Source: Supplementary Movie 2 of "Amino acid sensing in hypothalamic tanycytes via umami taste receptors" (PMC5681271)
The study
Tanycytes are glial cells lining the wall of the third ventricle of the brain. The authors apply L-amino acids to acute coronal slices of hypothalamus and use calcium imaging and ATP biosensors to test whether and how tanycytes respond.

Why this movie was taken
It belongs to the first experiments, on rat slices (Sprague-Dawley, 13-21 days old), in which single amino acids are puffed at the tanycyte layer; here it is L-arginine (probably about 5 mM estimated at the tissue). Cells are loaded with the calcium dye Fura-2, excited at 340 and 380 nm; a higher 340/380 ratio means higher calcium. The frames are pseudocoloured, but no colour key is given and it is not stated whether they show the ratio. Methods give 16 puffs of 300 ms, about one per second, from a pipette about 60 µm from the cell bodies. Single panel; the field in the paper is 103 x 103 µm. Scale bar length, frame interval and puff onset are not stated for the movie.

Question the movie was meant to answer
Does calcium change in the tanycytes when arginine is puffed, and if so, when and where?

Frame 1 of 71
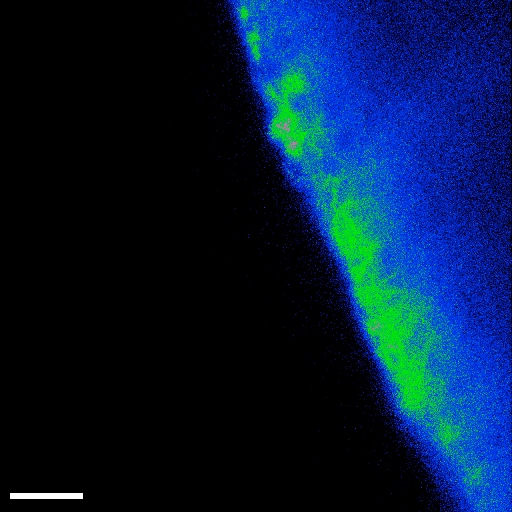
Tanycytes form the wall of the third ventricle here: their cell bodies line the edge facing the dark, fluid-filled lumen, and in general each sends a long basal process into the hypothalamic parenchyma, toward neurons or blood vessels. This places them between cerebrospinal fluid and the circuits that control feeding. Earlier work showed that tanycytes answer glucose with calcium signals that depend on released ATP acting on P2Y1 receptors, which empty internal stores and can carry a wave from cell to cell. The experiment asks whether arginine, puffed at the cell bodies, also raises their calcium; a receptor or a transporter could in principle couple the two.

The layer is probably at rest, although puff onset is not marked. Fura-2 signal is strongest in a band of cell bodies along the wall, with gaps and a few brighter patches, and it fades into the parenchyma without resolving individual processes. This pattern may mostly reflect where the superficial cells took up dye, because the dark lumen and graded falloff look more like fluorescence intensity than a clean ratio. The brighter patches therefore cannot be read as higher resting calcium; changes within the same cells will be the useful evidence.

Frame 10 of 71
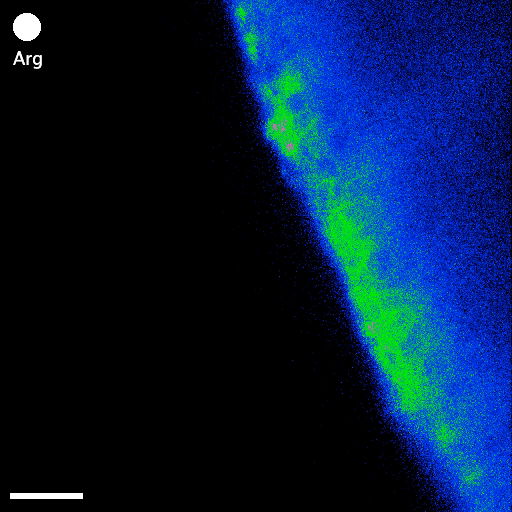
The tanycytes show no clear calcium response yet. Before the arginine marker appears, the same cell bodies hold nearly the same Fura-2 signal, with no spontaneous calcium wave along the wall, although these frames contain only two distinct images. The marker is present from frame 9, so the earlier frames supply the resting baseline. At frame 10 the cells keep their earlier pattern, and the small bright patches vary no more than they did before.

The ventricular wall does shift by roughly 0.7-0.8 µm toward the lumen as the marker appears. The puff probably disturbs the tissue mechanically, so a local change at the shifted edge should not be taken for calcium. Mechanical stimulation can itself release ATP in many glia, but this movement has not yet triggered a visible rise. The silence does not rule out arginine sensing: the amino acid must build up over repeated puffs, and a route through released ATP, P2Y1 and internal stores would add further delay.

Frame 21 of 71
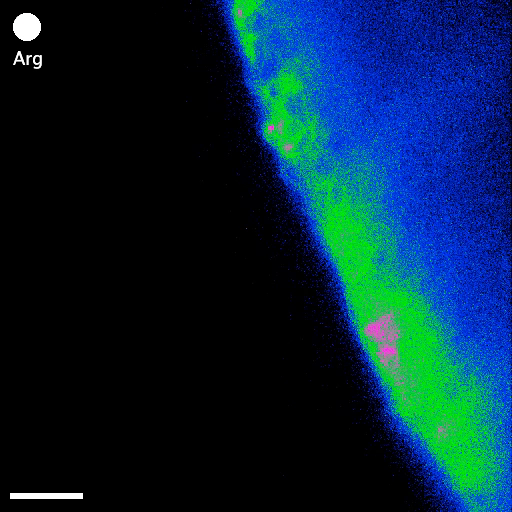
The tanycytes are now raising their calcium during the arginine puffs, and the response is building rather than switching on all at once. It starts weakly by frame 13 in a few cell bodies at the wall. By frame 17 these cells are stronger, a separate group about 25 µm along the wall has joined them, and so has a cell body at the far end of the wall, about 70 µm away on the opposite side and beyond the upper cluster. By frame 21 the rise is much larger, fills the gap between the first two groups and extends into the nearby parenchyma. The upper cluster, which lies between the leaders and the far-end cell, barely changes, so general dye drift or tissue movement is a poor explanation.

The delay and growth would fit arginine building up, followed by receptor-driven store release or ATP passed between cells, but neither is shown here. Distant cells rising together, with quiet cells between them, suit separate cells reaching threshold better than one wave leaving the leaders, although a signal could have reached the far-end cell from outside the field. The parenchymal signal may come from basal processes, deeper cells or scattered light. Mechanical stimulation by the repeated puffs also remains possible without a vehicle control.

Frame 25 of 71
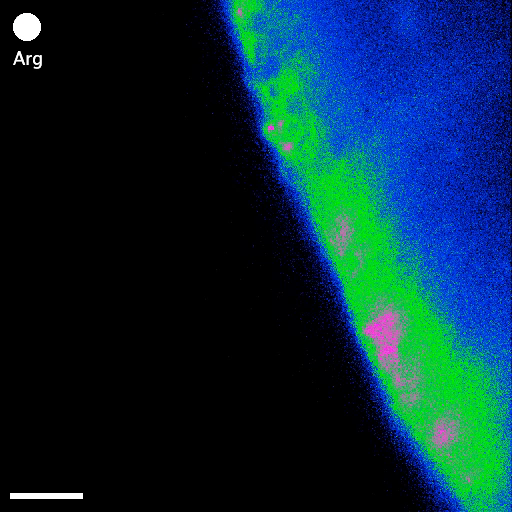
The tanycytes are still raising their calcium, and more of the layer is now responding strongly. The group that was already brightest has intensified and widened. Cell bodies roughly 25 µm away along the wall on either side have strengthened too, and the rise extends toward the upper cluster and a little deeper into the parenchyma. The upper cluster itself changes little, while the wall cell at the far end beyond it stays raised and gains slightly. The response is therefore patchy along the wall, perhaps because neighbouring cells differ in sensitivity or in the arginine that reaches them.

A small, faint patch about 30 µm inside the parenchyma, level with the far end, also brightens above its surroundings. It is too local for general scattered light and could be a deeper cell or part of a process, although its identity cannot be told here.

Growth on both sides of the leaders would fit ATP or another messenger spreading between cells, but the cells on one side had clearly begun to rise already, so arginine building up across the layer fits equally well. Nothing in this interval separates release from stores from calcium entry. Each image is held for about four frames, so the order of events is known no more finely than that.

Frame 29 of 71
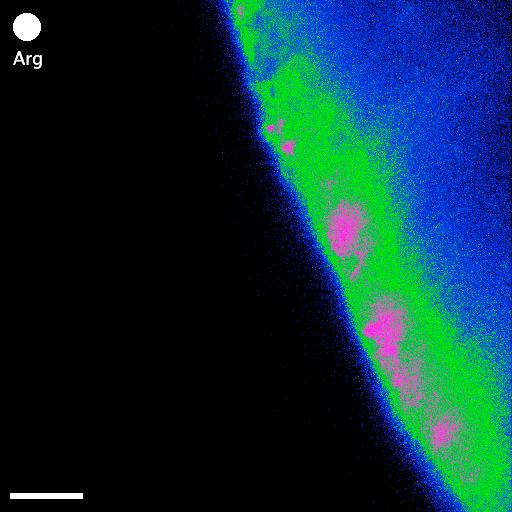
The tanycytes' calcium response is now spreading along the wall, and the strongest new rise has moved away from the cells that led it. The core of the leading group gains little, although it widens, and the display scale could hide more. The flanking cells about 20 µm closer to the upper cluster rise sharply and now rival it, while those on the opposite side gain less.

The rise also reaches the upper cluster, especially its parenchymal side, and extends several micrometres deeper. Those cells are therefore recruited late rather than unresponsive. At the far end of the wall, the cell that responded early stays raised, while most cells around it creep up only slowly. The faint patch deep in the parenchyma stands out a little less than before, so it was probably a brief response of its own.

Neighbours catching up as the leaders' core levels off would fit a relayed signal such as ATP acting on P2Y1 receptors. In tanycytes answering sweeteners, a small local response was followed by a larger one that spread and needed P2Y1 (PMC5363357). Arginine diffusing outward from the pipette could produce the same order, and blocking those receptors would help separate the two. The diffuse signal just behind the wall could be basal processes, deeper cells or scattered light.

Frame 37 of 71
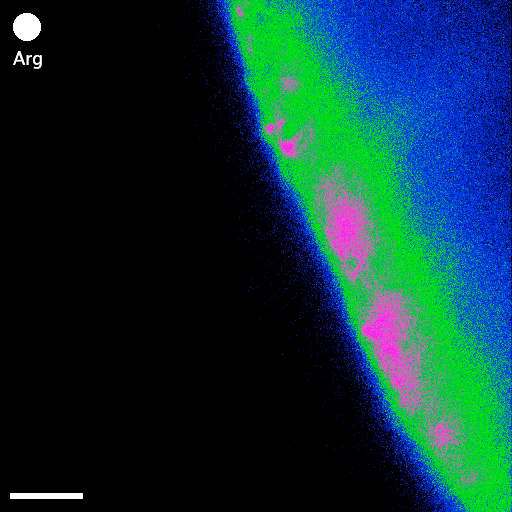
The tanycytes' calcium response now takes in most of the far end of the layer, beyond the upper cluster. One wall cell there had been raised since frame 17 and its neighbours were creeping up; by frame 37 the rise is clear across the region. A new focus appears on the parenchymal side of the upper cluster, about 30 µm from the flanking group and about 20 µm from the early far-end cell, and the low-signal gap near the far end fills in. The flanking cells keep strengthening and extend toward it. Recruitment is therefore filling in between sites that were already active rather than travelling one way along the wall. The cells at the opposite end gain a little by frame 33 and then slip back slightly.

The original leaders still intensify and join up along the wall.

Late recruitment with arginine still present suits a relay such as ATP on P2Y1 receptors, from either side, but slow arginine accumulation or different cell sensitivities would also explain it. The slight fall at the opposite end may be early recovery or receptor desensitisation, or just a focus shift. Sustained signal in the early responders suggests continued stimulation, without distinguishing store release from entry.

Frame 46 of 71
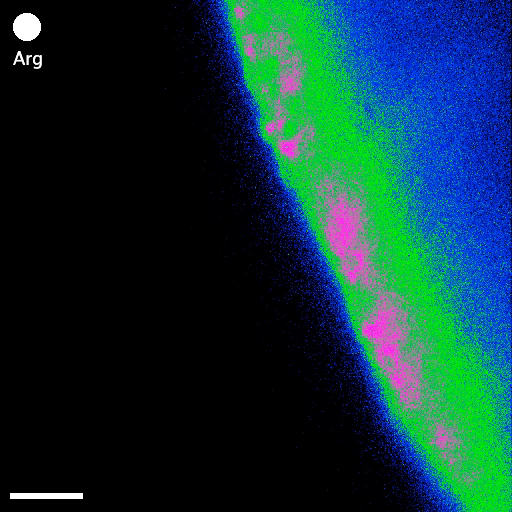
The tanycytes' calcium response is shifting along the wall: cells at the far end keep rising while the groups that responded earlier begin to ease. Beyond the upper cluster, the focus seen at frame 37 strengthens by frame 41. By frame 45 it has grown into a patch of several cells, with another site brightening nearer the lumen. Meanwhile the flanking group's bright core shrinks and the original leaders narrow, although both stay well above their resting signal. A small set of cells between them rises, so the decline is not uniform, and dye bleaching or focus drift alone is an unlikely cause.

Easing while the arginine marker remains could reflect store depletion, receptor desensitisation or calcium pumping, each probably timed by when a cell was recruited. Late rises farther out still suit either an ATP relay or spreading arginine. Cells at the opposite end hold just below their earlier peak, neither recovering much nor gaining.

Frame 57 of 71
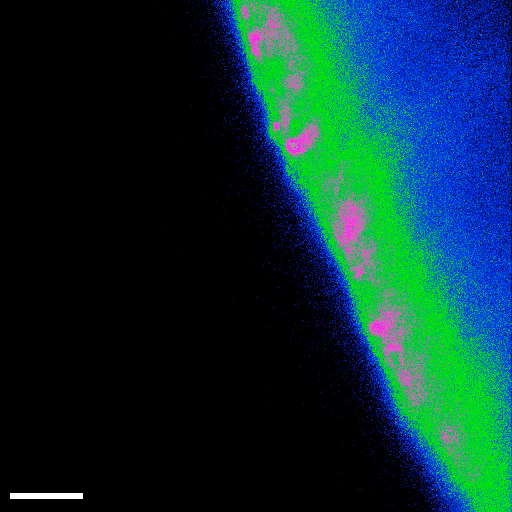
The tanycytes have entered recovery unevenly. The arginine marker is gone from frame 49, and the original leaders and flanking group shrink slowly at first, then more clearly by frame 57, when the signal linking cells within each group thins. The cells at the opposite end fade too. Their calcium is probably being pumped back into stores or out across the membrane as stimulation ends. Because the easing began while the marker was still on, some desensitisation or store depletion may contribute.

The cells in and beyond the upper cluster lag. One curved group in that cluster extends and strengthens by frame 53 and stays high. The far-end cells, both near the lumen and on the parenchymal side, keep rising to a peak around frame 53 and have begun to fall by frame 57, as has the neighbouring parenchymal focus. Rises outlasting the puffs fit a relay such as ATP: in tanycytes answering sweeteners, the part that needed ATP receptors also outlasted the stimulus (PMC5363357). Lingering arginine could produce them too.

The wall shifts back roughly a micrometre from the lumen, starting as the marker goes, which supports my earlier reading of a mechanical push; a focus change may slightly affect these differences, but not all in opposite directions.

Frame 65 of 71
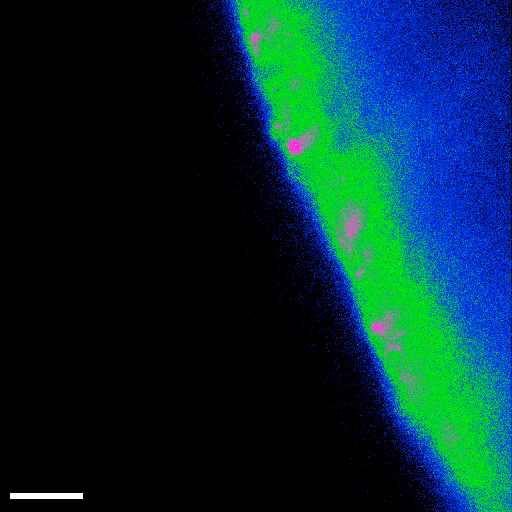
The tanycytes are now recovering along the whole layer, including the cells that responded last. The far-end cells near the lumen, which peaked around frame 53 and had started down by frame 57, keep falling, and by frame 65 only small spots remain. The flanking group and original leaders shrink to thin cores, and the cells at the opposite end fade as well. Pumping into stores and out across the membrane probably now outpaces calcium release or entry nearly everywhere, as arginine washes away and any ATP relay dies down.

The curved group holds on longest: its body at the wall stays strong while its parenchymal arm weakens. Slower clearance or local persistence of a messenger could explain this, but dye load could too.

Signal in the adjoining parenchyma retreats alongside the cell bodies, as expected if processes recover together or if much of it was scattered light. Because the fall is now so general, bleaching or slight defocus could contribute more than before.

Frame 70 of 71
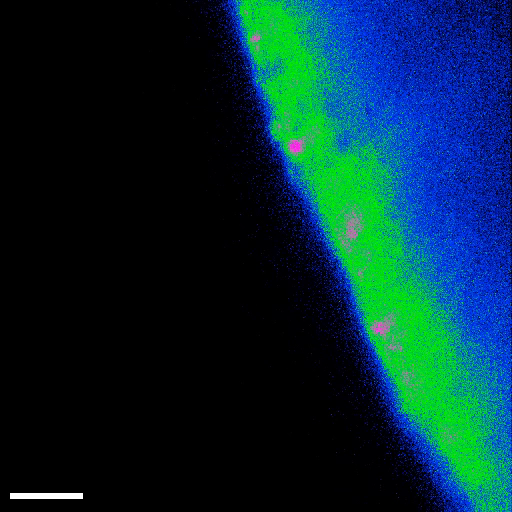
The tanycytes are still recovering, and most have lost only about half of their displayed rise. A single step at frame 69 thins the flanking group, weakens the original leaders slightly and nearly clears the remaining far-end spots. Recovery is most complete around the leaders, about 60 percent, and less at both ends of the layer, about 40 to 45 percent. The curved group's parenchymal arm fades too, while its body at the wall stays almost at its peak. That body was among the brighter spots before the puffs but is now clearly above that level, so dye load alone does not explain it; its calcium may clear slowly, or the cell may be damaged. Neighbouring spots in the upper cluster have returned to rest or slightly below, which could include some bleaching or a focus change.

The low-signal gap near the far end has begun to reopen, and signal in the adjoining parenchyma has retreated further, consistent with pumps restoring calcium in most cells after a reversible response.

So calcium rose during the arginine puffs, first in a few cells at the wall, including one at the far end, then across the layer between them, and has partly reversed. The movie cannot separate an ATP relay from arginine spread, store release from entry, or arginine from the puff itself.

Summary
Tanycytes line the third ventricle, between cerebrospinal fluid and hypothalamic circuits, and earlier work showed that they answer glucose through ATP, P2Y1 receptors and calcium stores. Here the layer was quiet until the arginine marker appeared at frame 9. A few cell bodies at the wall rose weakly by frame 13. By frame 17 a group about 25 µm along the wall and a single cell about 70 µm away at the far end had joined, with the upper cluster between still quiet. Flanking cells rivalled the leaders by frame 29, and the rest of the far end filled in by frames 37-45. Early responders eased from frames 41-45 while the far end still rose. The marker went at frame 49, yet late cells climbed until about frame 53. The whole layer was falling by frame 61, apart from one cell body. At frame 70 about half of the displayed rise remained. Calcium pumps probably drove the fall. Real times are not given; the file holds 18 distinct images, each shown for about four frames. If the marker spans all 16 puffs, images are about 1.6 s apart and the first rise came within about two seconds, which is a guess.

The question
Mostly. Tanycyte calcium very probably rises when arginine is puffed: the layer is stable in frames 1-12, separate cell bodies rise at frames 13-21, the signal fills the wall and adjoining parenchyma at frames 25-45, and it falls at frames 57-70. Cells rising and falling at different times argue against dye drift or movement as the main cause. When and where are answered in frame order, but not in seconds. That arginine itself is the cause is not shown here, because there is no vehicle puff and the wall moved with the puffs, by up to about 1.5 µm. Two things weaken a purely mechanical cause. In the companion lysine movie the tissue moved at least as far while cell signal stayed flat for about five images after the puffs began. In this type of slice, control puffs of artificial cerebrospinal fluid changed the Fura-2 ratio by only 0.02, against 0.14-0.22 for two effective sweeteners (PMC5363357). It is not stated whether the display is a ratio, so calcium cannot be quantified.

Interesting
First, recruitment did not simply travel one way. Cells about 70 µm apart rose together by frame 17, cells between them filled in later, and some kept rising after the marker went. A small patch about 30 µm inside the parenchyma also rose briefly around frame 25. This could be uneven sensitivity, arginine drift, an ATP relay, or a signal entering from outside the field. I am fairly sure of the order, unsure of the cause. Tests: dye in the pipette, a wider field, reversed bath flow, and P2Y1 block or apyrase.

Second, the upper cluster was among the brightest groups at rest yet responded late, so dye load does not set the order. Tanycyte subtypes may differ in sensitivity; distance alone is a weaker explanation, because a cell farther along answered earlier. Confidence is moderate to low. Tests: move the pipette, then stain the recorded cells for subtype markers.

Third, the body of the curved group was moderately bright at rest, rose further, and stayed almost at its peak to the end, while neighbouring spots returned to rest or slightly below. Dye load alone does not explain this. Slow clearance, damage or a focus shift might. Confidence is low. Tests: longer recording, true ratios, a second puff train and a viability dye.

